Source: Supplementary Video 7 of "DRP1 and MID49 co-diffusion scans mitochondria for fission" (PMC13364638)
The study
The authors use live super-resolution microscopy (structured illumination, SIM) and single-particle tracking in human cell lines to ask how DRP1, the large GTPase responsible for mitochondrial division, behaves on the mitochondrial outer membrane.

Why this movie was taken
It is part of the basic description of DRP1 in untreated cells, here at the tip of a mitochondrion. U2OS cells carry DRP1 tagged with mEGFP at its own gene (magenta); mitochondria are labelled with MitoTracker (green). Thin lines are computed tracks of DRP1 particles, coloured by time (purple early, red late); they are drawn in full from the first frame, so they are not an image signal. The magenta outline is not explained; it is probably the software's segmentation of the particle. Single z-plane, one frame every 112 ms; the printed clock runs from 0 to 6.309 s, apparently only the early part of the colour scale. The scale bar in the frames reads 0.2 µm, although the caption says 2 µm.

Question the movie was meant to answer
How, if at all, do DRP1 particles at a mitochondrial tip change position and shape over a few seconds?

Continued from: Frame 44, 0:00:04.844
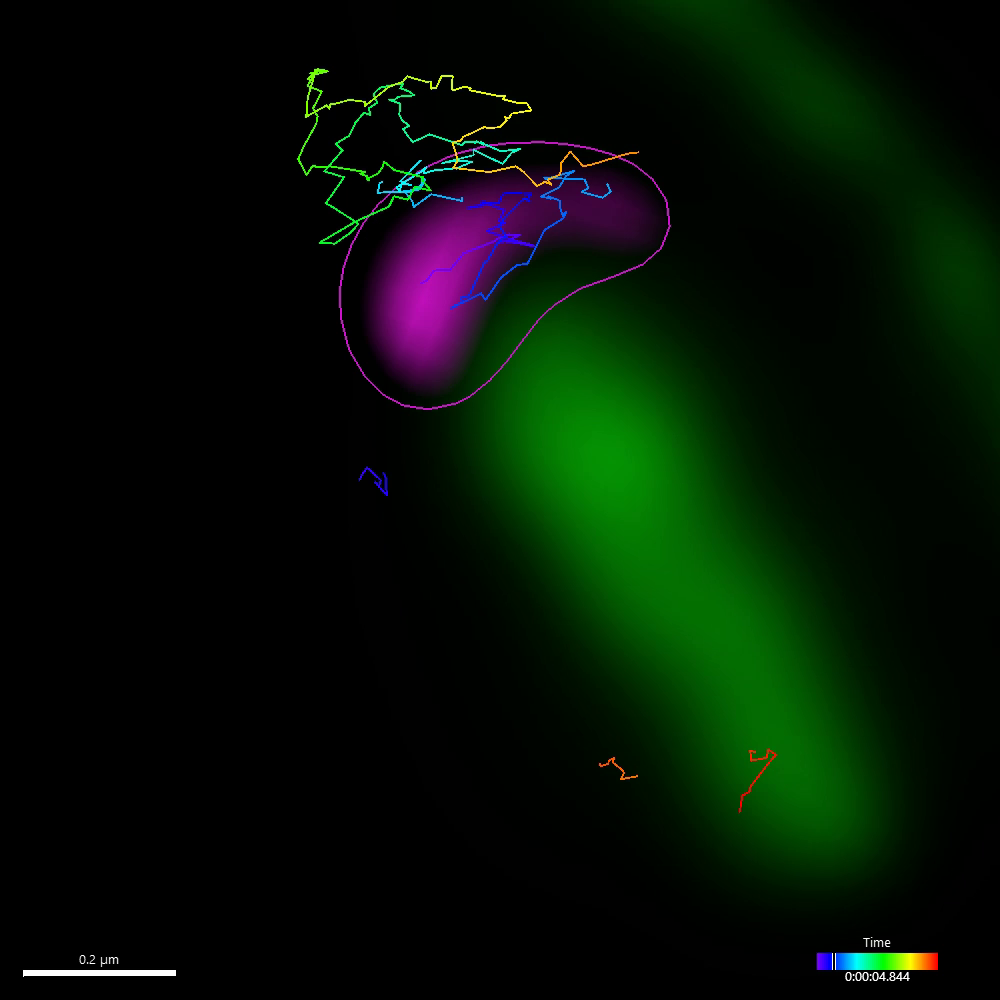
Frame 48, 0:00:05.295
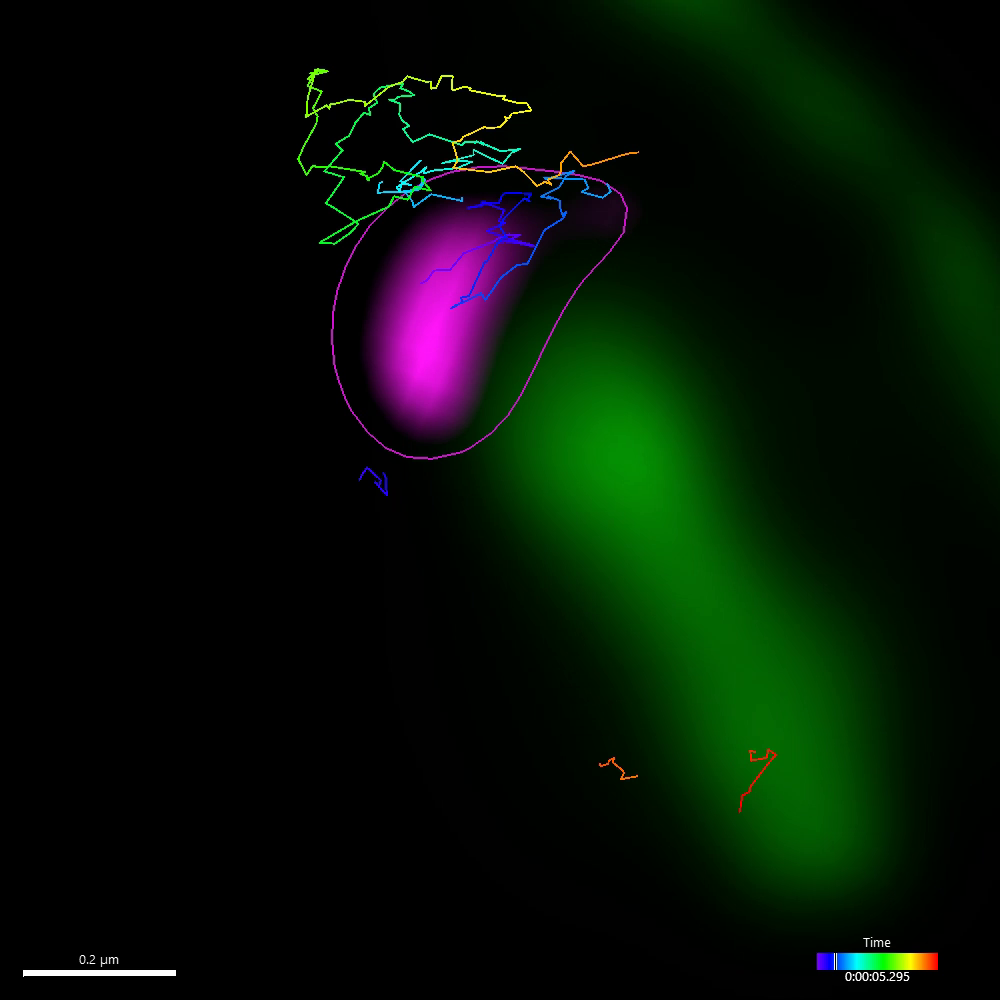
The DRP1 assembly concentrates further on the mitochondrial flank facing away from the neighbour, continuing the shift that began at 4.84 s. It holds its layout until 4.96 s. By 5.07 s, the arm brightens sharply and its dense part extends about 0.06 µm farther from the tip by the printed bar. At the same step, the lobe nearest the neighbour and the connection to it fade to a trace. The new layout then persists to 5.30 s, with only modest further brightening.

Sliding and packing of oligomers along the outer membrane could explain the direction, but the weak lobe had too little signal to supply the flank's gain. More of the curved assembly probably rolled into focus, while recruitment from the cytosol remains possible. The MitoTracker-labelled end retreats by about 0.04 µm, consistent with tilt or reshaping.

The rod gains a shallow waist or bend midway along its length, first clear at about 5.30 s, but no DRP1 is visible there, so it is not evidence of DRP1-driven constriction.

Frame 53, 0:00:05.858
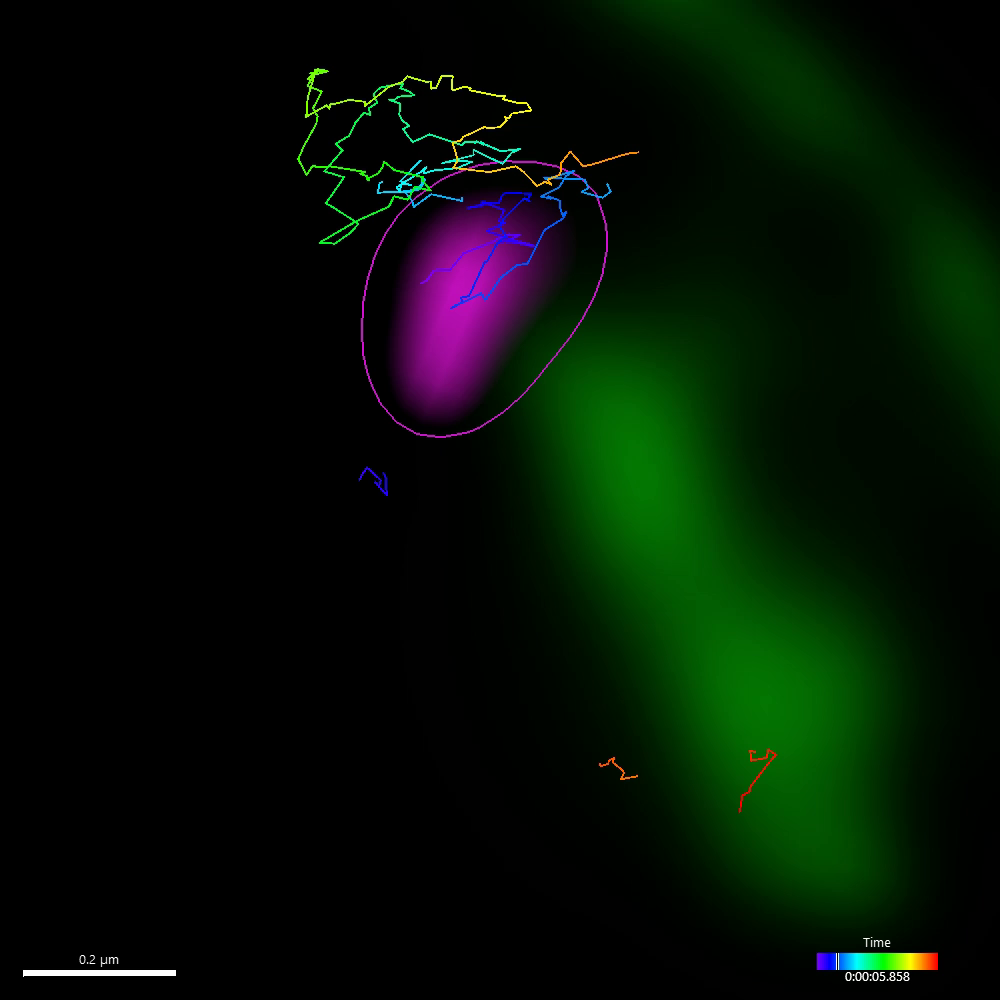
The DRP1 assembly condenses from a hooked arm into a single, short bar on the mitochondrial flank, then begins to level out toward the tip. The trace lobe near the neighbour is gone by 5.41 s. From about 5.52 s, the tipward end broadens slowly while the dense flank end weakens. By 5.86 s the flank half loses about 40% of its signal in one step while the part across the tip holds, so the bar becomes more even, and its flank end pulls back slightly.

The slow phase fits DRP1 oligomers sliding or spreading back toward the tip within one connected assembly. The final step needs something more, because the tipward part gains far too little to account for the flank's loss. Part of the assembly probably rolled out of focus, although detachment is possible.

The mitochondrion also reshapes: its DRP1-bearing end narrows, mainly at 5.41 s, and loses MitoTracker signal while the far half brightens and bulges, making the rod more sinuous. From 5.75 s a faint shoulder of mitochondrial signal spreads from this end toward the neighbour. This supports tilt or bending. The midway waist persists without visible DRP1, so DRP1-driven division remains unsupported.

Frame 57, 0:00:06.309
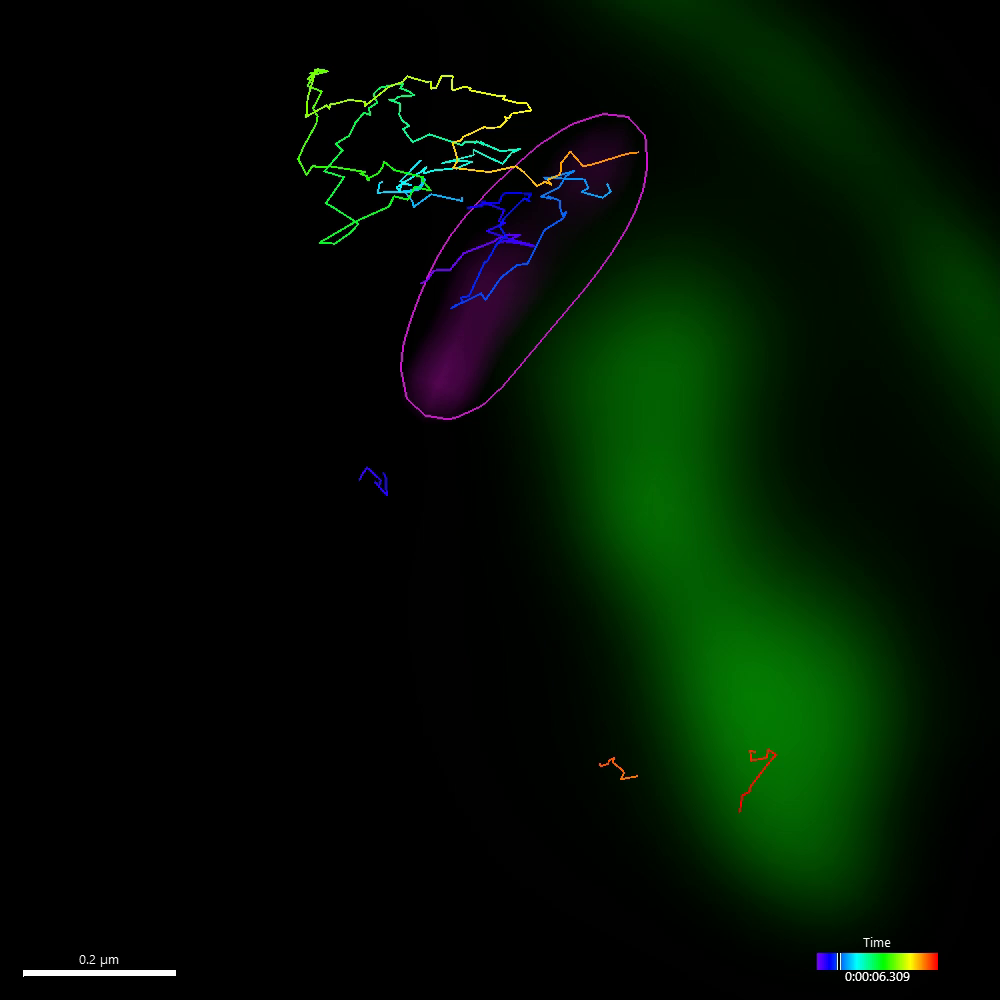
The DRP1 assembly reverses its spread toward the tip, then gives way to a faint, stretched band. The bar largely holds until 5.97 s; by 6.08 s its tipward part has faded, leaving DRP1 concentrated at the flank end. A weak lobe reappears on the neighbour-facing side by 6.20 s while the flank stays dense. In the last step, the flank loses most of its signal, and a thin, dim band joins it to that lobe.

The connected band fits oligomers spread along the outer membrane, but the lobe gains far too little to account for the flank's loss. Much of the assembly probably rolled out of focus, since the mitochondrial end bends toward the neighbour from 6.08 s, its faint shoulder filling in and reaching about 0.05 µm farther. Detachment cannot be excluded.

Over the whole movie, DRP1 remains tip-associated while repeatedly changing shape and weight. Sliding within a flexible cap is plausible, but one focal plane cannot separate it fully from rotation. The midway waist still lacks visible DRP1, and no division occurs.

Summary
DRP1 cycles between the cytosol and the mitochondrial outer membrane, where, in other work, its oligomers use GTP hydrolysis to constrict and divide the organelle. In this cell, a DRP1 assembly stays associated with one mitochondrial tip for 6.3 s but keeps reshaping. It begins as an uneven cap, dense on one flank, evens out by 0.45 s and becomes compact across the tip by 0.79 s. Its signal then falls in steps (1.35, 1.69 and 2.03 s) while a separate spot beside the flank appears and outshines it by about 2.37 s. The weight returns to the tip within one frame at 3.15 s, crosses to the neighbour-facing side through a continuous arc (3.6–4.06 s), returns to the opposite flank by 4.84 s and strengthens there at 5.07 s. By 6.31 s only a faint, stretched band remains. Total visible DRP1 falls about sevenfold by 2–3 s, recovers to about three quarters of its peak by 5.4 s and drops again, while MitoTracker falls only about a fifth overall. Sliding oligomers, rotation of a curved cap through focus, and exchange with the cytosol all remain possible contributors. The mitochondrial end changes shape during the low-DRP1 period and bends late, but the organelle does not divide.

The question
The movie answers partly. It shows clearly that the visible DRP1 assembly is neither static nor fixed in shape: it moves between the two sides of the tip and alternates between cap, arc, arm and bar, often within 0.1–0.5 s, while staying at the tip. The best evidence is 0.00–0.79 s (compaction), 3.6–4.06 s (transfer with intermediates) and 4.51–5.30 s (return to the flank). It does not show why. Brightness changes too much for redistribution alone, and one focal plane cannot exclude rotation or exchange. This is one tip, the densest DRP1 reaches the display limit, some shape detail approaches SIM resolution, and the tracks' later colours lie beyond the footage. Distances assume the printed bar, which makes the rod about 0.3 µm wide, close to the 0.32 µm measured by SIM in U2OS cells elsewhere (PMC4755738).

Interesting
First, the tip cap and flank spot trade signal (2.03–2.48 s, then back at 3.15 s) without a visible bridge. They could be parts of one curved assembly swinging through focus; direct travel would need over 3 µm/s, far above the roughly 0.05 µm/s of motile DRP1 clusters in other work (PMC4755738). I am fairly confident of the timing, but unsure of the link. Fast volumetric imaging, or photoconverting one site, would test it.

Second, the flank-weighted layout at the start recurs at 4.84–5.30 s. DRP1 could have preferred sites there, perhaps adaptor patches or an ER contact, or the tip could be rocking. Confidence in a preferred site is low with one recurrence. Imaging MFF, MiD49/51 and ER alongside DRP1, with an outer-membrane marker to report rocking, would separate these.

Third, a shallow waist appears midway along the rod at about 5.3 s, and the rod becomes sinuous by 6.31 s, its end bending toward the neighbour, without visible DRP1 at the waist. Bending by cytoskeletal or ER forces, or tilt, could cause this. I am confident of the shape change but not its cause. Three-dimensional imaging with actin, microtubule and ER markers, plus DRP1 depletion, would test it.

